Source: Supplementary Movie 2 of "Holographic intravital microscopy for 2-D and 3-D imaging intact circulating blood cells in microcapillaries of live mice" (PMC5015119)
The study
The authors use label-free interferometric (quantitative phase) microscopy to image circulating blood cells inside intact microcapillaries of the mesentery of living, anaesthetised BALB/c mice.

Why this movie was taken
It is part of the basic 2-D demonstration of the method; no treatment is described for it. Single panel, no dye or marker. The static signal from surrounding fatty tissue and the plasma background have been subtracted, leaving moving objects. Colour gives dry mass density computed from optical phase delay (pale = about 0, through yellow and red to black = 1.8 pg/µm²), read as haemoglobin in red blood cells. The number in pg at lower right is the measured dry mass. The dashed lines are not explained; they presumably outline the capillary. Field of view 26 × 26 µm, scale bar 10 µm. Camera rate 1,000 Hz; the printed clock runs from 0.001 to 0.999 s, though the text mentions 0.5 s and many frames may be repeats.

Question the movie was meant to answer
What can be seen and measured of individual blood cells, in shape, movement and dry mass, as they travel through a capillary of a live animal?

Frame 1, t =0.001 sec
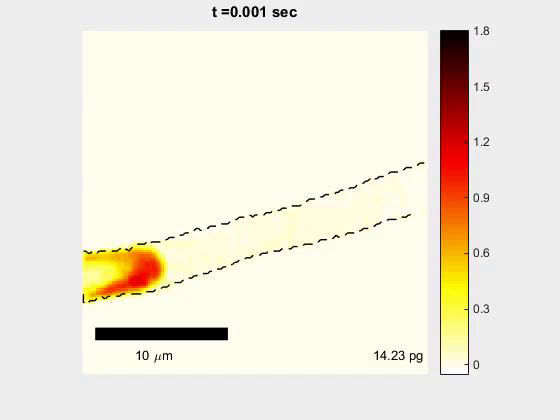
A mouse red blood cell is squeezing through a mesenteric capillary narrower than itself. The cell is a flexible bag of haemoglobin with no nucleus, bounded by a membrane on a spectrin skeleton. At rest, mouse red cells are discs about 6 µm across, whereas the outlined lumen here is only about 3.5 µm wide, so cells must fold and pass in single file. In other capillaries, this close fit leaves a thin plasma layer that lubricates the cell and keeps the distance for oxygen transfer to tissue short. Haemoglobin supplies nearly all the dry mass, so the optical signal maps how it is spread through the folded cell. The movie asks how shape, speed and mass behave during passage.

At this first moment, one cell nearly fills the lumen at one end of the visible segment, and the vessel beyond it holds only plasma. The cell has a rounded, haemoglobin-thick cap (about 0.9–1.2 pg/µm²) and a thinner hollow behind it, with a thicker arm along one wall, resembling an asymmetric parachute or slipper. The cap probably leads, but one frame cannot show direction. The 14.23 pg reading is close to a typical mouse red cell's haemoglobin content, although the cell reaches the field edge and may be cut off.

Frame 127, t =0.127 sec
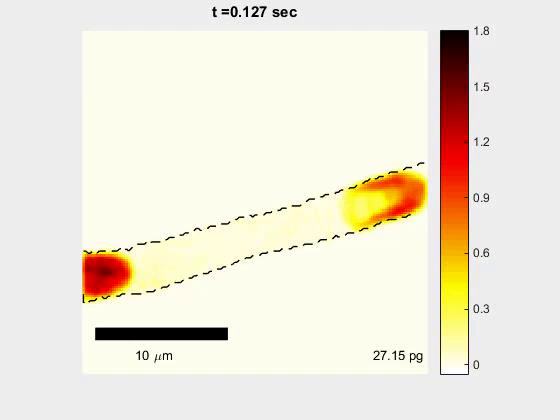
Plasma flow carries the red cell through the segment, thick cap first, which confirms the suspected direction. The cell crosses in about 0.12 s, moving at roughly 0.1–0.15 mm/s at first, about 0.23 mm/s midway, and slower again near the far end. The narrower mid-vessel could speed it up, because the same flow passes through a smaller cross-section; a heartbeat pulse is also possible. One passage cannot separate them.

The cell stays folded, its hollow trailing and its haemoglobin spread into arms along both walls, so it becomes a more symmetric parachute. Dry mass wanders between about 13.4 and 15.0 pg while it is alone, without a lasting change, as expected for a sealed cell that changes shape without losing haemoglobin. The plasma signal around it drifts over the same interval, which probably explains much of the wandering.

A second object, probably another red cell, now enters behind a long plasma gap, raising the total to 27.15 pg. Its visible part is compact and denser, up to about 1.5 pg/µm², perhaps because it is folded or turned differently, or because cells overlap.

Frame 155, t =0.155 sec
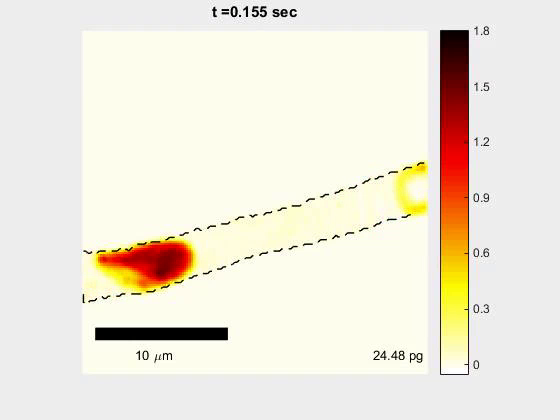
Plasma carries both cells along as a single train. The departing cell's rear and the newcomer's front each advance about 4.5 µm in 28 ms (roughly 0.16 mm/s), so the gap of about 16 µm barely changes. Both seem to quicken slightly late in the interval, which hints at a shared change in flow rather than local narrowing, though the difference is small.

The second cell, now fully inside, is about 7 µm long and folded into a slipper: a haemoglobin-thick front fills most of the lumen, a dense tail trails along one wall, and only a thin fringe lies toward the other. Its membrane was probably sheared unevenly after entering off-centre. The first cell leaves only its thin rear rim around a nearly mass-free hollow, probably plasma.

The total peaks at 28.62 pg, then falls to 24.48 pg as the first cell exits. Most of that remaining mass belongs to the newcomer, making it clearly heavier than the first: perhaps a larger red cell, or two closely overlapping cells.

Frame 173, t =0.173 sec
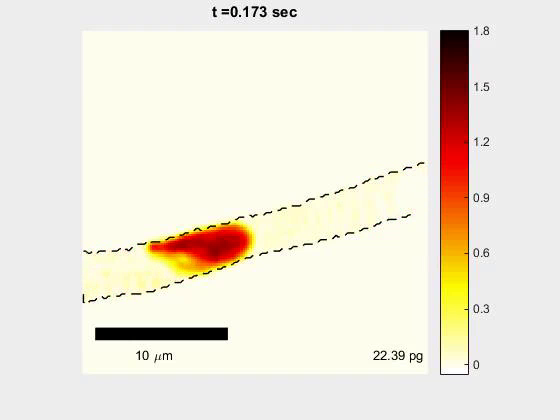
Plasma flow quickens and carries the second red cell toward mid-vessel at about 0.22–0.26 mm/s, up from roughly 0.16. The first cell's rear rim leaves by 0.165 s at a similar speed. Because that cell had slowed near the same exit earlier, local narrowing alone cannot explain its speed, so a shared flow rise is more likely, perhaps from the heartbeat or changed resistance elsewhere.

The second cell keeps its slipper shape but stretches slightly, its front outrunning its tail by about half a micrometre, and its densest region thins from about 1.5 to 1.35 pg/µm². The narrowing lumen and greater shear probably spread its haemoglobin along the vessel.

With the first cell gone, the total drifts only from 22.87 to 22.39 pg, too little to suggest haemoglobin loss. That exceeds the first cell's 14 pg but falls short of two such cells. A large red cell, unequal overlapping cells or residual plasma signal could contribute.

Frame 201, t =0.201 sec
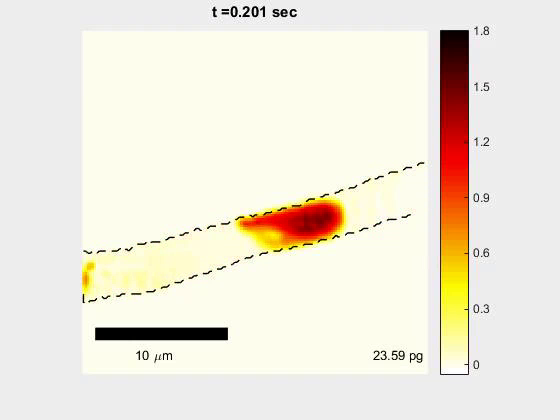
Plasma carries the second red cell past mid-vessel in a nearly steady slipper shape. Its front and tail both advance about 7 µm in 28 ms, so the folded membrane and spectrin skeleton are probably near balance with the flow forces. Its speed rises to about 0.28 mm/s where the lumen is narrowest (just under 3 µm), then eases to about 0.22. Narrowing may therefore contribute more than I suggested, although falling flow would look similar.

Haemoglobin thickens again in the cell's front, reaching about 1.5 pg/µm², while the thin region behind it along the opposite wall becomes a clearer hollow. This weakens my idea that the narrow lumen simply spread the haemoglobin out; a slight roll or refolding could redistribute it along the light path.

The total stays at 22.1–22.7 pg until 0.197 s. It then reaches 23.59 pg as a third object, probably another red cell, appears at the inlet about 12 µm behind, a shorter plasma gap than before.

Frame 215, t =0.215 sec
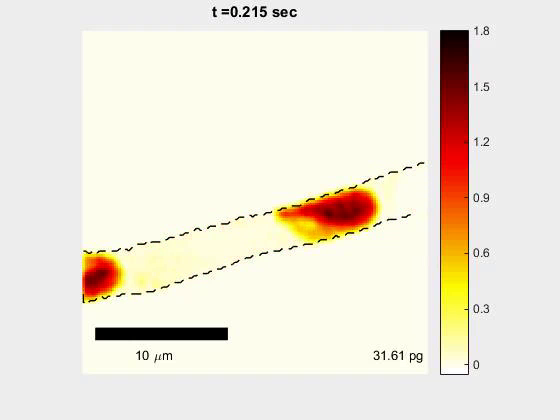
Plasma flow pushes a third red cell into the segment while the second moves on toward the outlet, and their differing speeds help with the narrowing question. The second cell travels at about 0.2 mm/s where the lumen is roughly 3 µm wide, whereas the newcomer's front advances at about 0.17 mm/s through an inlet nearer 3.7 µm, so the plasma gap lengthens slightly. Because both are measured at the same moment, vessel width probably explains part of the difference, although the newcomer's front may still be changing shape.

The third cell leads with a blunt, haemoglobin-thick cap reaching about 1.5 pg/µm², which strengthens its identification as a red cell; its trailing part is still hidden. Its entry raises the total from 23.59 to 31.61 pg.

The second cell keeps its slipper form, with the dense tail along the same wall and the hollow opposite. That shows no clear further roll, though membrane circulation around the cell would be invisible here.

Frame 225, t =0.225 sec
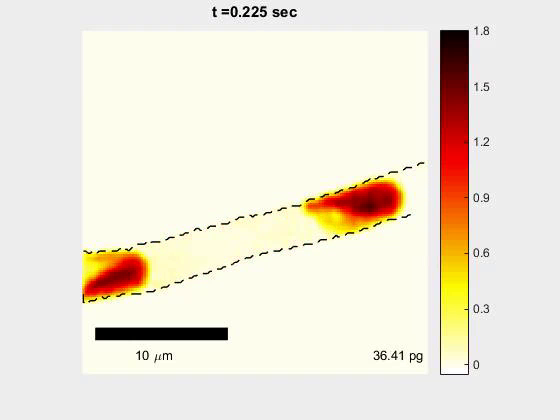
Plasma now carries the second and third red cells at nearly the same speed. The second cell and the third cell's front each advance about 2 µm in 10 ms (roughly 0.2 mm/s), so the plasma gap stays near 12 µm. Both now occupy stretches about 3.2–3.5 µm wide, so their matching speeds fit the idea that lumen width contributes to local speed, though the interval is short.

As more of the third cell enters, it proves to be a slipper too, but a mirrored one: its haemoglobin-thick arm trails along the wall opposite the second cell's dense tail, with a thin rim and hollow on the other side. The vessel's shape therefore does not dictate which side folds; each cell's entry position or orientation probably does.

The total rises to 36.41 pg. Subtracting about 22.5 pg for the second cell leaves nearly 14 pg, already matching the first cell, although the third's rear may still be hidden. The second cell keeps its shape and looks increasingly like the heavy exception.

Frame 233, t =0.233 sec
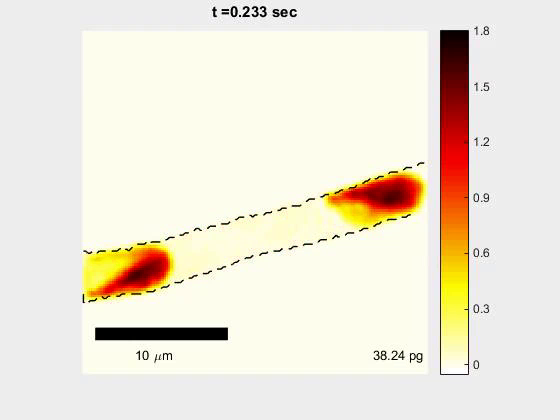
Plasma flow keeps the second and third red cells moving as a pair, at about 0.20-0.22 mm/s, with the plasma gap still near 12 µm. The second cell reaches the outlet with its slipper shape unchanged, front and tail advancing together, so its membrane and skeleton still appear balanced against the flow.

The third cell's haemoglobin-thick arm now tapers to a thin tip along its wall, while a pale, haemoglobin-poor sheet lies on the other side and still reaches the inlet. About 7 µm of the cell is visible. Most of its haemoglobin therefore sits toward the front, and the total climbs more slowly (36.41 to 38.24 pg, about half the earlier rate) although the cell has not slowed.

Subtracting about 22.5 pg for the second cell leaves nearly 16 pg and rising. The third cell thus exceeds the first cell's 14 pg, so my description of the second cell as a heavy exception was premature; cells may simply vary, or residual plasma signal may add to the total.

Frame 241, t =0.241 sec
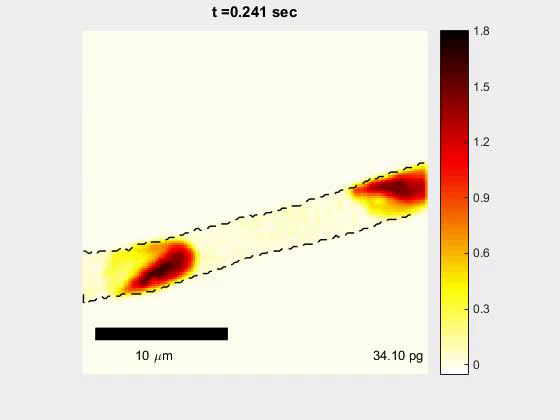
Plasma flow carries the third red cell's rear clear of the inlet while the second cell begins to leave. The third cell's front and the second cell's tail both advance about 1.9 µm in 8 ms (roughly 0.24 mm/s, perhaps slightly faster than before), and their plasma gap hardly changes.

The third cell proves to be about 7 µm long, with a pale, haemoglobin-poor sheet closing its back and only plasma behind. Its dense arm shortens by roughly half a micrometre as the arm's tip gains on the front, and the core stays near 1.5 pg/µm². The trailing fold is probably being drawn in as the cell enters the narrowing lumen, although a slight roll would look similar.

The total falls from 38.24 to 34.10 pg because the second cell's thick front is leaving, not because haemoglobin is lost. The third cell was almost wholly in view at 0.233 s, so the estimate of about 16 pg I called "rising" probably has little further to climb. The second cell, near 22.5 pg, again looks heavier than both others.

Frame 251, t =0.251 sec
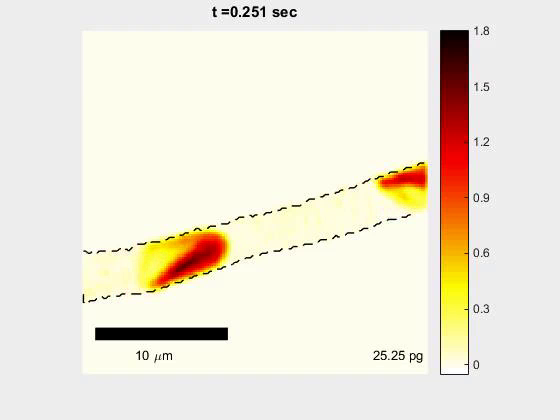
Plasma flow carries the third red cell into the narrowing lumen faster than the second leaves through the wider outlet. The third advances about 2.7 µm in 10 ms (roughly 0.27 mm/s) and the second's tail about 2.1 µm (0.21 mm/s), shortening the plasma gap by about half a micrometre. A plasma plug of fixed volume should shorten as its leading part enters a wider lumen, so this again favours vessel width as one influence on speed.

The third cell keeps its mirrored slipper, but its dense core thins from about 1.5 to 1.35 pg/µm², much as the second cell's did on reaching this stretch. This repeat partly revives the idea that narrowing spreads the haemoglobin, though a roll remains possible. The arm no longer shortens, so my "drawn in" reading lacks support.

The total falls to 25.25 pg as the second cell exits. That remaining sum is an upper limit for the third cell, whose mass may exceed my 16 pg estimate.

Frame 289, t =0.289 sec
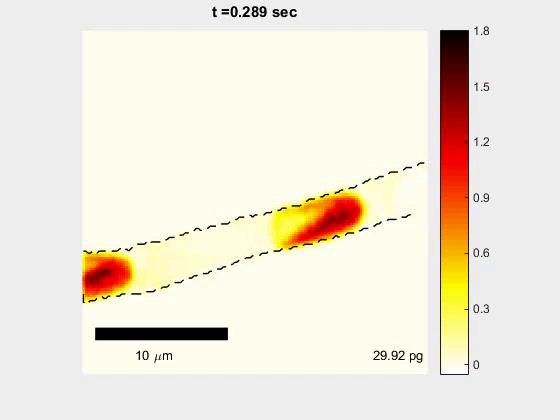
Plasma flow carries the third red cell through the narrowest stretch and brings in a fourth, showing that both lumen width and overall flow set cell speed. While the second cell's tail leaves the wider outlet at about 0.2 mm/s, the third moves at nearly 0.29, shortening the plasma gap by about 1.4 µm; it then eases to about 0.25. The fourth enters at roughly 0.25 mm/s where the third's front made only 0.17, so flow has probably risen too.

The third cell stays about 7 µm long, its slipper fold balanced against flow. Its densest haemoglobin shifts slightly toward the front, by slight refolding or rolling.

Nearly alone, the third cell gives 19.46 pg, not my subtracted 16 pg. The second and third solo totals exceed their joint 38.24 pg by over 3 pg, so each probably includes shared residual plasma signal, and the second is less exceptional than I suggested. The fourth cell's dense, blunt front lifts the total to 29.92 pg, with its rear still hidden.

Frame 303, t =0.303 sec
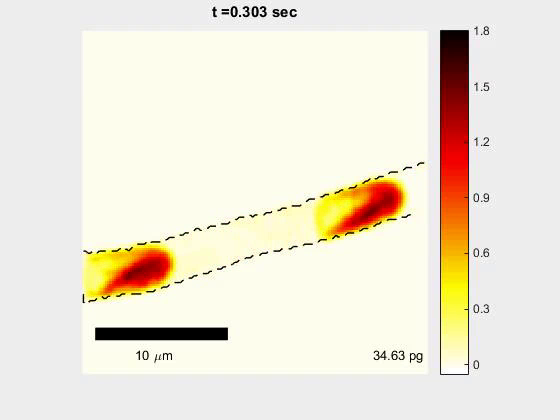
Plasma flow carries the third and fourth red cells toward similar speeds. The third moves at about 0.26 mm/s at first and about 0.2-0.22 as it reaches the wider outlet, while the fourth holds near 0.22. The gap stays near 11 µm, so plasma is passing both cells on at nearly the same rate, and the third's slowing fits lumen width more simply than a drop in overall flow.

The fourth cell, now about 7 µm in view, is another slipper: its haemoglobin-thick core (about 1.5 pg/µm²) tapers into an arm along the same wall as the third's, with a thin rim and hollow opposite. Because the second folded the other way, the vessel does not fix the side, but it may bias it.

The total climbs ever more slowly, from 29.92 to 34.63 pg, because mainly the haemoglobin-poor rear is now entering. Subtracting 19.46 pg leaves about 15 pg, close to the other cells, though a little of its rear may remain hidden.

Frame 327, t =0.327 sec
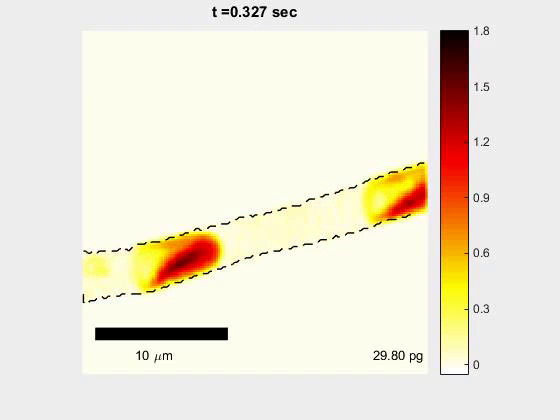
Plasma flow weakens along the whole visible segment, so the third and fourth red cells slow together. Both advance about 3.8 µm in 24 ms (roughly 0.16 mm/s, down from about 0.22), and the plasma gap stays near 11 µm. Because the fourth slows while approaching the narrower stretch, where lumen width alone should speed it up, I was too quick to prefer width over falling flow for the third's slowing. A heartbeat phase or changed resistance elsewhere could be responsible.

The fourth cell clears the inlet as a slipper about 7 µm long, its dense core and fold largely preserved despite the slower flow. The total does not rise as its rear enters, and later drops to 29.80 pg as the third's haemoglobin-rich front exits.

Behind the fourth, a small, faint body under 2 µm across (about 0.2–0.3 pg/µm²) drifts in near the vessel axis. It could be a platelet, although a protruding edge of another cell or residual background remains possible.

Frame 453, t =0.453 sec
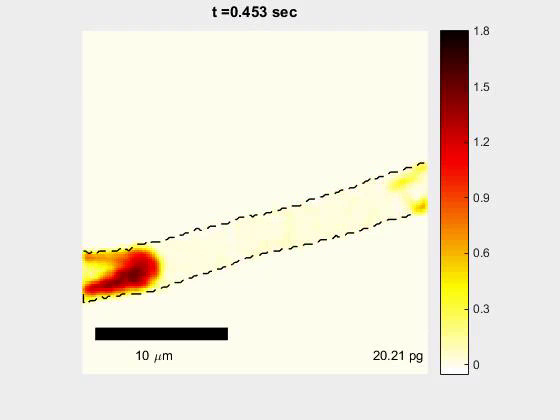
Plasma flow stays weak, so the fourth red cell crosses the narrow stretch at only about 0.18 mm/s, where the third reached nearly 0.29. This confirms that overall flow fell, and width only modulates it.

The small body travels separately behind the fourth cell, which rules out a protruding cell edge and makes residual background unlikely. A platelet fits best, since it holds only about 0.5 pg. It keeps pace until about 0.389 s, then moves at roughly 0.24 mm/s, closes its 2–3 µm gap by 0.433 s and settles in the cell's rear hollow. The cell slowing first in the wider outlet probably helps the body gain. Plasma circulating between cells may add to it: in simulated single-file flow, such vortices capture 1 µm particles (PMC5511268).

The fourth cell's core thins in the narrowing and thickens beyond it, again favouring reversible spreading. Its solo reading, about 17.4–18.9 pg, includes the small body.

After about 20 µm of plasma, a fifth red cell enters at roughly 0.15 mm/s, with a haemoglobin-thick cap and unequal arms around a hollow. Its heavier arm follows the same wall as the third's and fourth's, supporting a wall bias.

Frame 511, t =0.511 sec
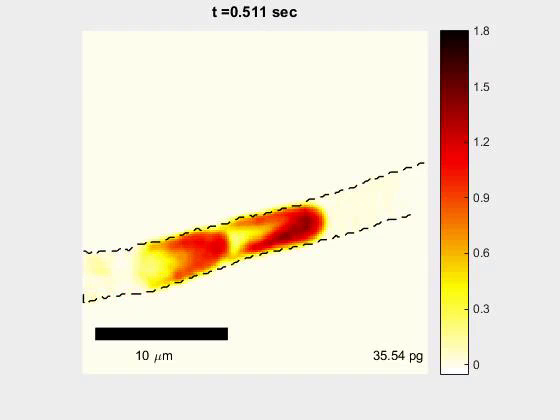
Plasma now carries two red cells almost end to end. A sixth cell enters less than 1 µm behind the fifth's trailing arms, where earlier cells had 11–20 µm of plasma between them. Uneven cell delivery at upstream branches probably causes such clustering.

The fifth cell speeds up from about 0.18 to 0.24 mm/s as it enters the narrowing, while the sixth, still in wider lumen, rises only from about 0.18 to 0.20. Flow has therefore probably recovered somewhere upstream or downstream, with width adding to the fifth's gain. The fifth stretches from roughly 6 to 7 µm, its heavier arm staying on the same wall, so narrowing seems to draw its fold out.

The sixth, about 7 µm long, has a blunt cap near 1.1 pg/µm² that thins toward 0.9, two short arms and a broad haemoglobin-poor rear: more a parachute than a slipper. Together they read 35.54 pg, averaging just under 18 pg, which again suggests ordinary cells plus some residual plasma signal.

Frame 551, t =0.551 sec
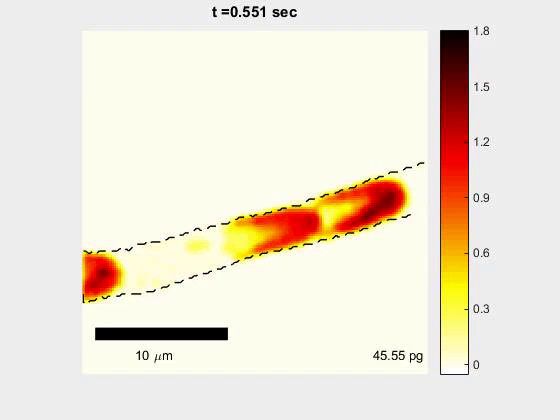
Plasma flow weakens again, so the recovery I described was brief. The fifth and sixth red cells both slow to about 0.16 mm/s, the sixth even as it approaches the narrowing. From about 0.537 s the sixth speeds up to roughly 0.2 in the narrow stretch while the fifth stays near 0.15 in the wider outlet. Lumen width therefore draws the pair about 0.5–0.8 µm closer, front to front, partly because the fifth's fold shortens.

The sixth cell lengthens slightly. Its cap thins a little further, to about 0.88 pg/µm², as it reaches the tightest stretch near 0.525 s, then thickens to about 1.0 as its front moves into widening lumen. It therefore follows the second, third and fourth cells, which supports reversible spreading of haemoglobin along the narrowing, although rolling or refolding could still contribute.

A small, faint body, probably another platelet, trails the sixth cell at about 0.19 mm/s, slowly closing on its rear. A seventh cell, probably another red cell, then enters with a dense, blunt cap about 8 µm behind the sixth, lifting the total from 36.37 to 45.55 pg.

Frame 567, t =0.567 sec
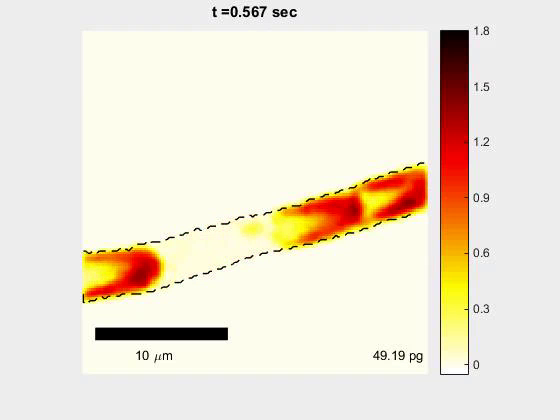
Plasma flow carries the red cells through at uneven speeds, and the cells shorten beyond the narrowing. The fifth cell's front advances at only about 0.15 mm/s while its arms follow at about 0.2. The sixth cell's rear, leaving the tightest stretch at roughly 0.22 mm/s, gains about 0.4 µm on its front. Its cap thickens further, to about 1.2 pg/µm², probably as stretched folds recoil in the wider lumen.

The seventh cell is confirmed as a red cell: a dense cap leads two arms around a trailing hollow, nearly a parachute. It enters steadily at about 0.19 mm/s, faster than the fifth's front in a similarly wide outlet. Outlined width alone cannot explain this; hidden vessel depth or the fifth's shortening may contribute.

The probable platelet makes about 0.27 mm/s and nears the sixth's rear. The total rises to 49.73 pg, its gain slowing as the seventh's hollow enters, then dips as the fifth's front leaves.

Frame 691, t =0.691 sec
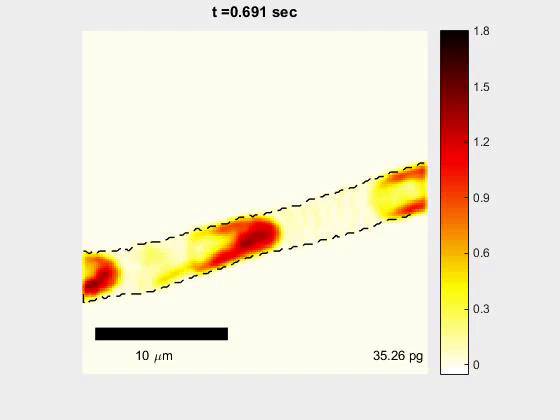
Plasma flow through this capillary keeps rising and falling. The sixth and seventh red cells slow together to about 0.15 mm/s near 0.60 s. The seventh and a newly entered eighth then move at about 0.25 mm/s near 0.64 s, and the eighth eases to about 0.18 as it nears the narrowing, where width alone should speed it up. Heartbeat pulsation or shifting resistance in neighbouring branches could cause this; these swings alone do not establish a regular rhythm.

The probable platelet behind the sixth cell reaches that cell's rear at about 0.575 s. A small dense spot then rides at the rim of the cell's rear hollow until the cell leaves near 0.635 s, so the platelet probably stays lodged there, as the fourth cell's did.

The seventh cell stretches slightly in the narrowing and shortens beyond it, consistent with elastic recoil of its fold. The eighth is a slipper with a dense, rounded core. Like the seventh, it has its heavier arm along the wall favoured by several predecessors, strengthening the bias.

Together they read 36.81 pg, again about 18 pg each. Behind the eighth, a thin streak continues from its heavier arm beside a faint patch; these may be a drawn-out membrane edge or platelets. A ninth dense cap, probably another red cell, now enters.

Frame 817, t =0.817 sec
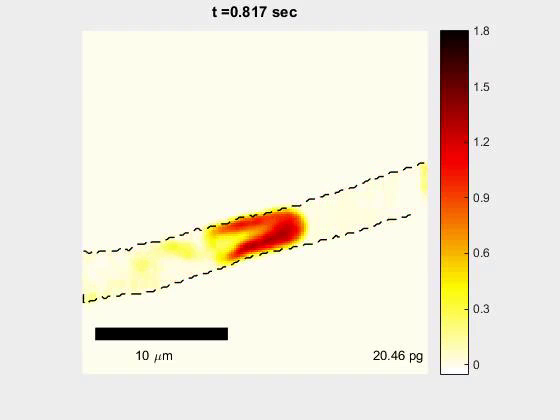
Plasma flow stays brisk, carrying the eighth red cell out, the ninth through, and a tenth in. The ninth moves at 0.23-0.26 mm/s near the inlet, peaks near 0.3 in the narrowing and slows beyond it. While its rear leaves at about 0.19, the tenth reaches roughly 0.27 in the narrowing, shortening the plasma gap from about 11 to 9 µm. Such simultaneous differences again implicate lumen width.

The ninth cell is an open parachute, its thin rear rim closing a broad hollow. Its core thins from about 1.5 to 1.2 pg/µm² in the narrowing and partly thickens beyond. The tenth is a slipper about 7.5 µm long; both have their denser arm along the favoured wall.

The streak behind the eighth cell separates by 0.705 s and falls nearly 2 µm behind, so my membrane-edge idea now looks unlikely; platelets fit better, though it is nearly 3 µm long. It then gains on the cell as the cell slows in the wider outlet, and touches its rear again by about 0.753 s. Faint bodies also trail the tenth.

The ninth and tenth together read 35.01 pg, again near 17.5 each; the tenth's nearly solo 20.46 pg probably includes these bodies and residual background.

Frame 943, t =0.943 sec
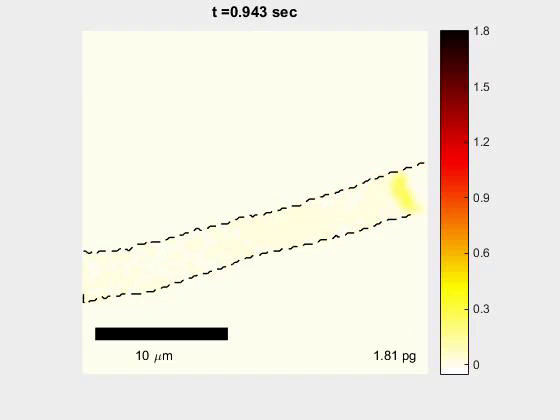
Plasma flow carries the tenth red cell out and leaves a cell-poor plasma stretch of more than 30 µm behind it, the longest gap so far. Upstream branches probably share out red cells unevenly. The tenth cell slows from about 0.27 to 0.13 mm/s and shortens by roughly 0.7 µm after the narrowing while keeping its fold, again suggesting elastic recoil.

Three small, faint bodies follow, and the first, elongated one reaches the cell's rear. The last also slows, to about 0.15 mm/s, then recovers to roughly 0.25 even in the wider outlet, so overall flow has risen again. It stays a rounded patch nearly 3 µm across, holding about 1 pg where the others hold about 0.3–0.6, until 0.937 s. That is far too little for a red cell and suits a platelet, although its span is large for one from a mouse. It then shrinks to a thin band, but the body ahead narrowed at the same place near 0.919 s, so faint objects are probably cut off there and the band does not show a disc turning.

The total is now only 1.81 pg, body included, so residual plasma signal is smaller here than I assumed. The tenth cell itself probably holds roughly 17–18 pg.

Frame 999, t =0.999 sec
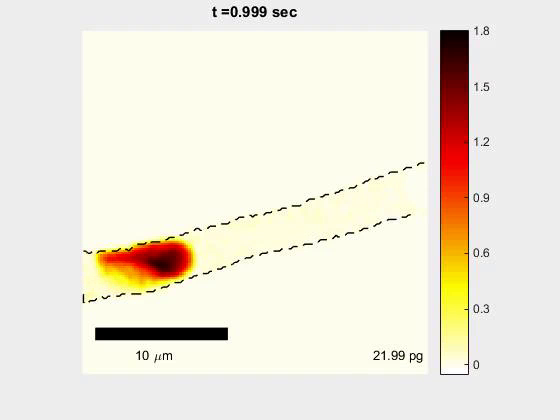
Plasma flow ends the cell-poor stretch by delivering an eleventh red cell, then weakens again. The last small body fades out at the outlet by about 0.949 s, and the new cell's cap appears at the inlet shortly afterwards. The cap advances at about 0.2 mm/s until 0.971 s, then slows to roughly 0.12, among the lowest speeds so far, although it is nearing the narrowing, where width alone should speed it up. Overall flow has therefore probably fallen again.

The cell proves to be a slipper about 7 µm long. As it clears the inlet, its dense core (about 1.6-1.7 pg/µm²) tapers into an arm along one wall, with a haemoglobin-poor sheet opposite. Tight folding or its orientation may make the core so thick.

Alone, it reads 21.99 pg. The nearly empty vessel read under 2 pg, but the plasma signal rises again once the cell enters, so the cell probably holds about 18–19 pg. Measured against its own surrounding plasma, the second cell held about 19.5 pg and the first about 13. Residual signal therefore inflates the readings without explaining the whole spread, which fits healthy mouse red cells measured elsewhere (16.4 ± 3.5 pg, PMC4650620).

Eleven red cells appear within the printed second, unevenly spaced but all folded in single file.

